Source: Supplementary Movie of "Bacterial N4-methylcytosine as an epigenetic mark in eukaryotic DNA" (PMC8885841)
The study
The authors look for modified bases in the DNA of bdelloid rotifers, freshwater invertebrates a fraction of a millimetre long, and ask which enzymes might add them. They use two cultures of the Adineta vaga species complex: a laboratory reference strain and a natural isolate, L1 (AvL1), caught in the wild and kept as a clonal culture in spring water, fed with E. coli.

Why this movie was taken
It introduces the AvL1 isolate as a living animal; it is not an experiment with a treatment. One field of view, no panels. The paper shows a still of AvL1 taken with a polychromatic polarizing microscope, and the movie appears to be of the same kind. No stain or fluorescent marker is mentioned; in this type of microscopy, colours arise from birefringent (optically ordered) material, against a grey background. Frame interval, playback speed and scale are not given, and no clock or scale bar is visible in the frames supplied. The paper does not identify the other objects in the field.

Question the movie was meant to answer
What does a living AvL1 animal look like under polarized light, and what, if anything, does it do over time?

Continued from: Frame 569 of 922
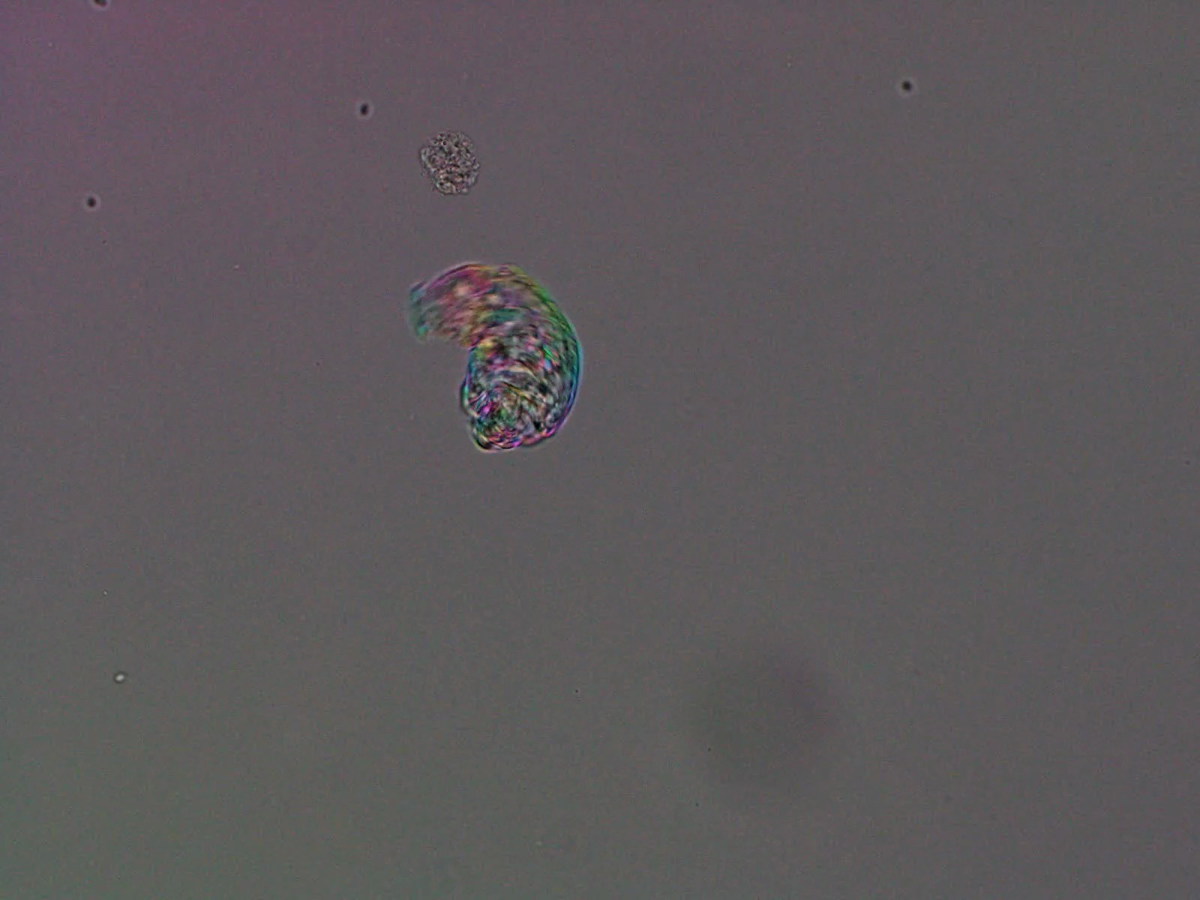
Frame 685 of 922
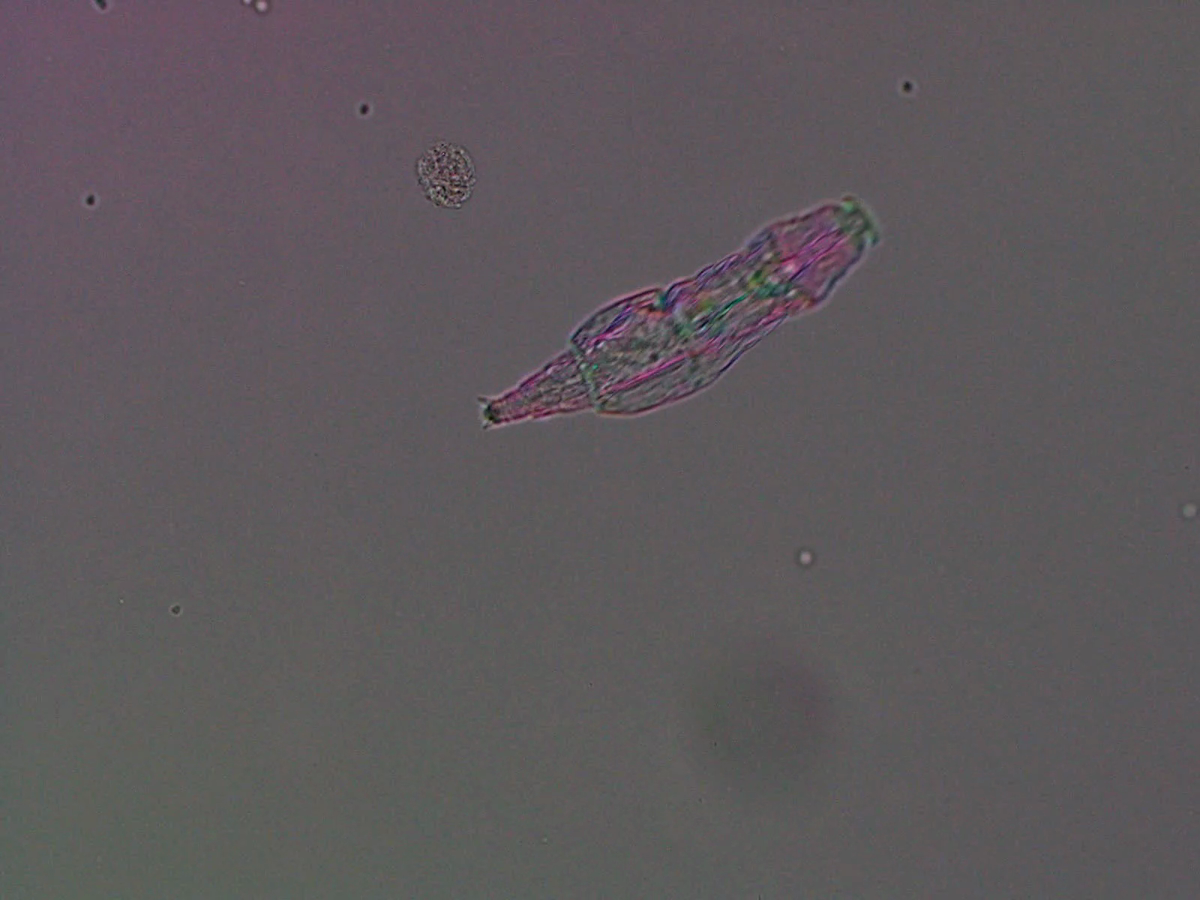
The rotifer completes a tenth reach and recoil, then swings almost right round into an eleventh, without leaving its toe hold. The tenth again straightens head and trunk before the foot slides out long and thin; recoil packs the foot and curls the body into another tight C. Both this fold and the previous one curl the head in the same rotational sense, and each following reach continues that turn. Longitudinal muscles on one side are therefore probably biased towards contraction, aiming successive reaches, although this gives no reason to think the animal always turns that way.

The near-reversal also tests the optical reading. Head and lengthwise streaks change hue only modestly because the body axis has tilted by much less than the heading has turned. Aligned fibres should behave this way: they look alike whichever end leads. So hue reports axis, not which way the animal faces.

The foot is now only partly extended, its spurs splayed around the dark toe tip, so the eleventh reach probably has length left to pay out.

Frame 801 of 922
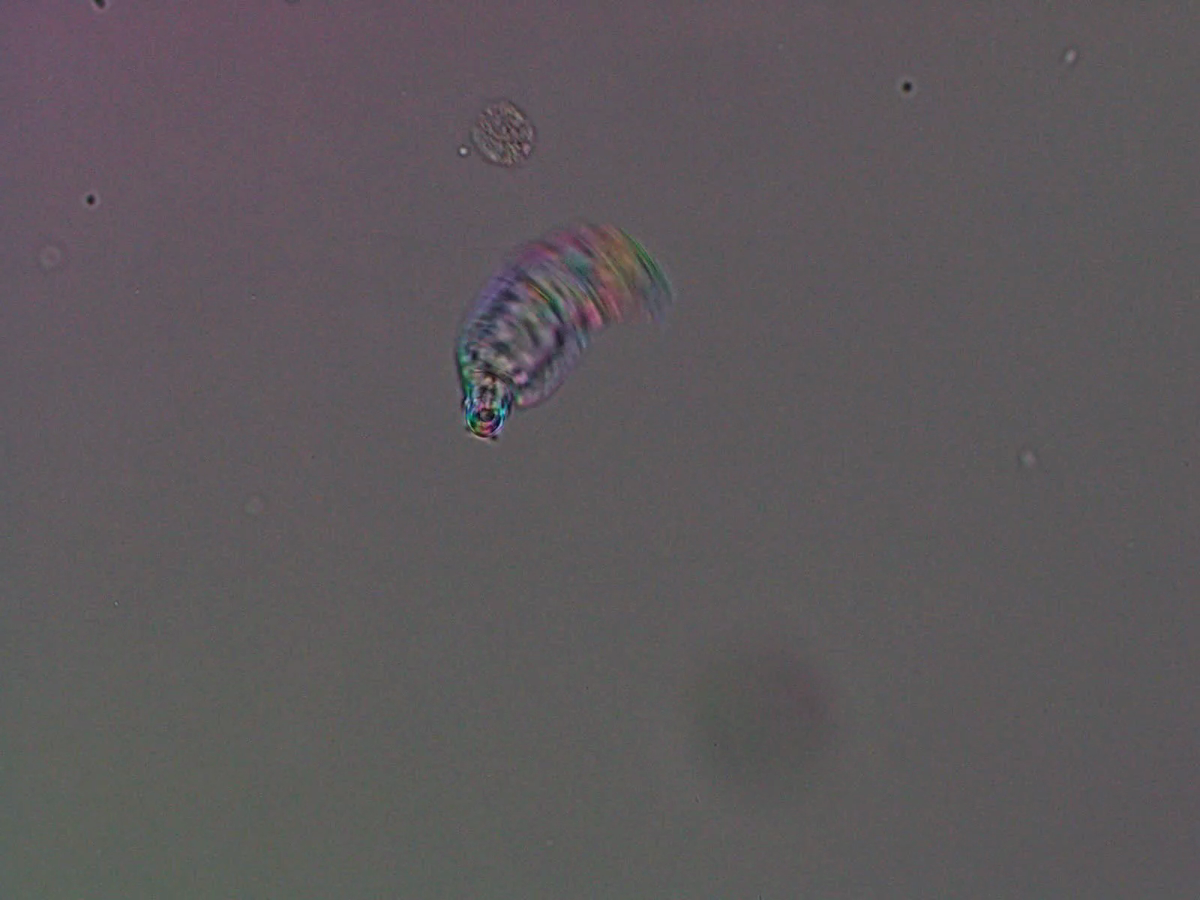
The rotifer completes its eleventh reach by paying out the rest of its foot, recoils into a C, then makes a full twelfth reach and recoils again, its toes still at the old hold. The eleventh fold again aims the next reach, turning it by nearly a right angle. The twelfth recoil, however, curls the head in the opposite rotational sense. The one-sided muscle bias I proposed is therefore not fixed; longitudinal muscle tone probably shifts between sides from cycle to cycle.

Early in the twelfth reach the head meets the granular body and keeps extending, displacing it outward, so contact again brings neither a pause nor immediate recoil. With the head later out of view, the recoil trigger stays unknown. The granular body returns displaced toward the curling side, supporting transport by moving water.

Motion blur now increases from foot to head, as expected for a body swinging about anchored toes. The packed foot's strong birefringence rings the dark toe region, probably from wall folded around it.

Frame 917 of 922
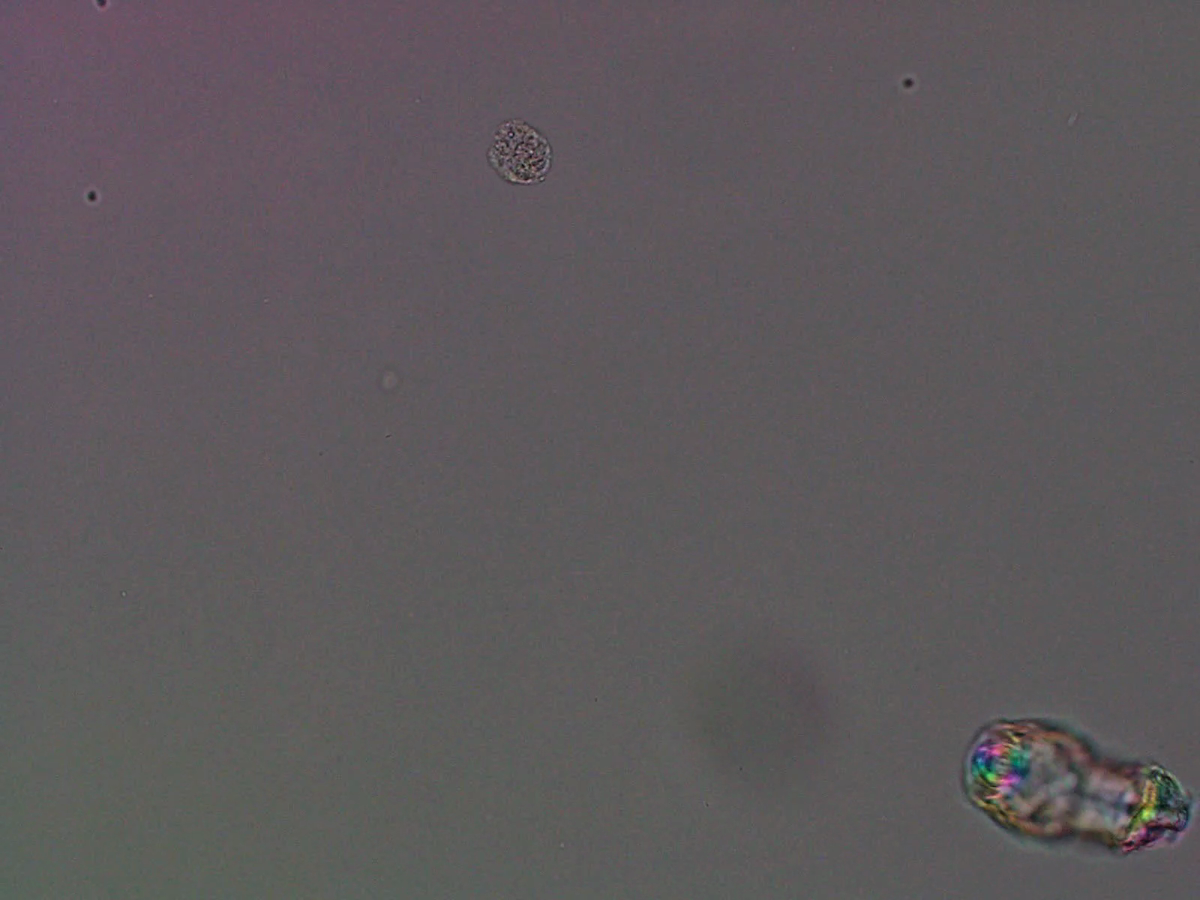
The rotifer finally gives up its toe hold and travels. The last fold again aims a thirteenth reach: head and trunk straighten, then the foot pays out. The next contraction is different. The body shortens by about a fifth and stays straight, the head crumples and crosswise wrinkles appear, while the toes still hold with the spurs splayed beyond them. Longitudinal muscles are therefore probably pulling evenly. This pull does not itself free the animal: it lengthens again along the same heading, beyond its previous stretch. Only then do the toes let go, and the foot is drawn into the trunk within about six frames.

The head now moves nearly twice as fast as during tethered reaching, and keeps that speed while body length is steady. The granular body stays put, so bulk flow is unlikely to carry the animal. Gliding on head cilia, relieved of the load of the stretching foot, fits best, although no cilia are resolved. Rapid departure also follows local feeding in other Adineta (PMC11245788).

About one body length from the old hold, the animal contracts within a few frames into a squat form, strongly birefringent at both ends, where wall and muscle are packed. The leading, squared-off end is the retracted head; the rounder rear holds the withdrawn foot. It then lengthens slightly. Neither release nor contraction has a visible trigger.

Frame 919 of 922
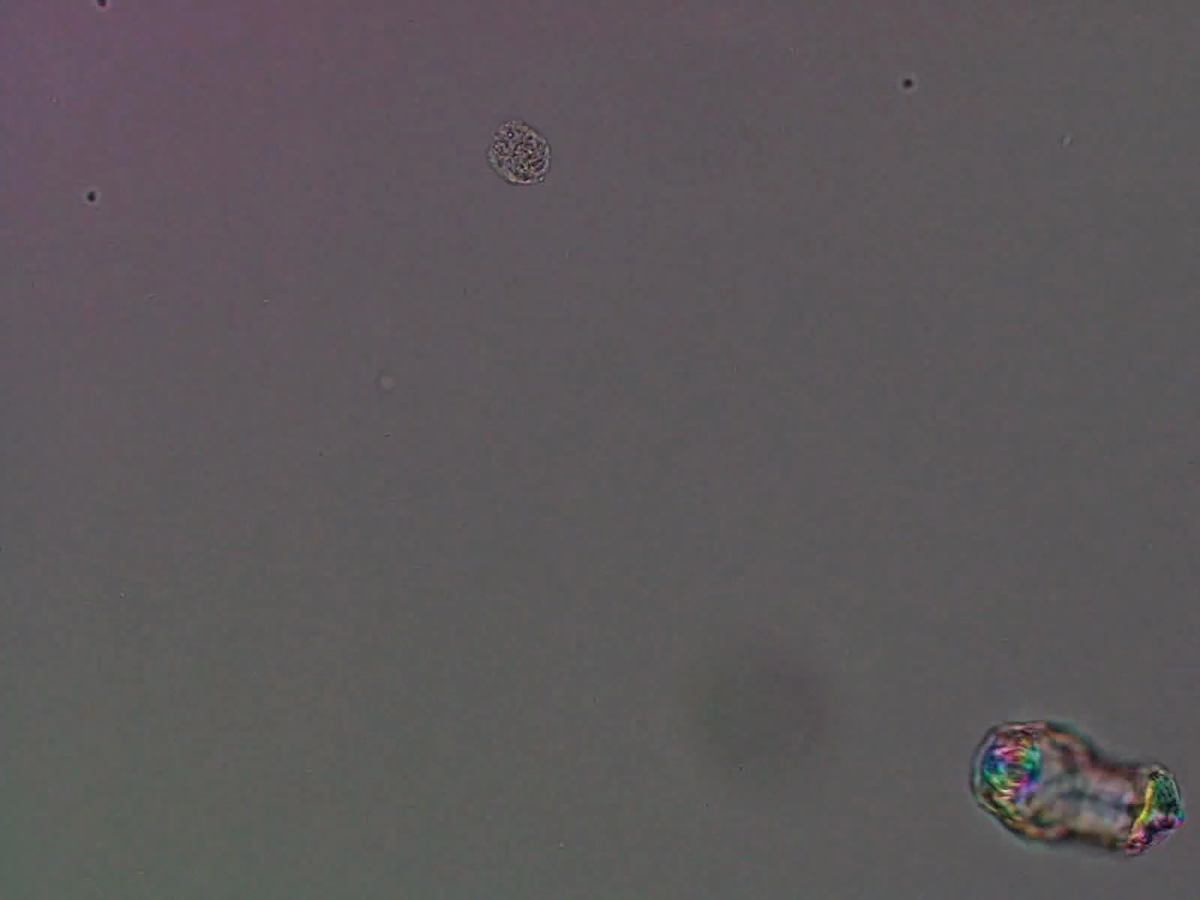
The rotifer stays contracted. It pulls in by about a twentieth, which only reverses a brief elongation and returns it to the length it held just before. Both ends move inward while the middle hardly shifts, so this is probably a small pulse of longitudinal muscle contraction rather than gliding or a pull toward one anchored end. The animal has not begun a sustained reach.

The birefringent knob at the rear sinks deeper, moving inward a little more than the rounded trunk rim around it. That fits a foot held inside the trunk, though no spurs or toes are visible. Within the knob, curved bands show different hues around an arc. Because hue follows fibre direction, wall folds or circular muscle wrapped around the withdrawn foot would produce this pattern. The opposite, squared-off end stays tightly packed, so the head is still retracted.

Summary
The single AvL1 rotifer works as a hydrostatic tube: pressurised cavity fluid, perhaps helped by head cilia, lengthens it slowly, while longitudinal muscles telescope it about five times faster. From frame 1 to frame 873 it makes thirteen reaches around one small toe hold, with recoils every 50 to 86 frames. Head and trunk generally straighten first and the foot slides out last (frames 115–165); recoil then shortens the whole body within a few to a dozen frames (frames 165–171, 553–569). The fold left by recoil usually points the head along the next reach, so successive casts sample different directions. The sense of turning runs one way for several cycles, then switches. Straight telescoping and foot-retracted bending from attached toes are the movements recorded in A. ricciae during what is taken to be feeding (PMC11245788), so this is probably foraging, although no ingestion is visible.

After a straight contraction (frames 845–855) the animal stretches again; the foot then comes free (by frame 875) and the animal leaves, probably on head cilia, although none are resolved. It contracts about one body length away and remains squat at frame 919. Birefringence strengthens where wall and muscle pack together and pales as they unfold. No release or recoil trigger was visible, and real durations are unknown.

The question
The movie largely answers this. Living AvL1 shows ordered material along the body: lengthwise streaks, probably muscle or folded wall, surround a granular core that is probably gut, with a telescoping, spurred foot. The rear of two patches behind the head is the mastax: paired, cross-barred jaws at the end of an axial strand (frames 219–227), as this method has shown before in A. vaga (PMC4661494). It also clearly shows what this animal does: reach, recoil and redirect around a hold, then detach, travel and contract. Hue goes once round its circle for each half-turn of the body, so it reports fibre axis rather than chemistry. The movie does not identify ovaries or cilia securely, show ingestion, or explain the behaviour. One animal cannot establish what is typical of AvL1, and nothing here bears on DNA modification.

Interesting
First, the recoil fold usually predicts the next heading (frames 171–873). Uneven longitudinal muscle tone could aim a search. I am fairly confident of the association, but less so of the mechanism. Tracking many animals and comparing fold angle with next heading, alongside muscle calcium imaging if feasible, would test it.

Second, the body unfolds front to rear but shortens almost everywhere together (frames 127–171). This suggests staged muscle relaxation and a common contraction command. I am confident of the sequence and moderately confident of the control; passive stiffness differences could also order unfolding. High-speed segment tracking with phalloidin maps of muscle would help.

Third, the head advances at a nearly constant speed during most of a tethered reach, then almost doubles that speed once the toes let go (frames 857–885). Head cilia may therefore help pull the body out against the resistance of the foot, rather than cavity pressure doing all the work. My confidence is moderate for the speeds and low for the cause, because release appears once. Filming the ciliary beat during reaching and gliding, and reaches with the cilia stopped, would test it.

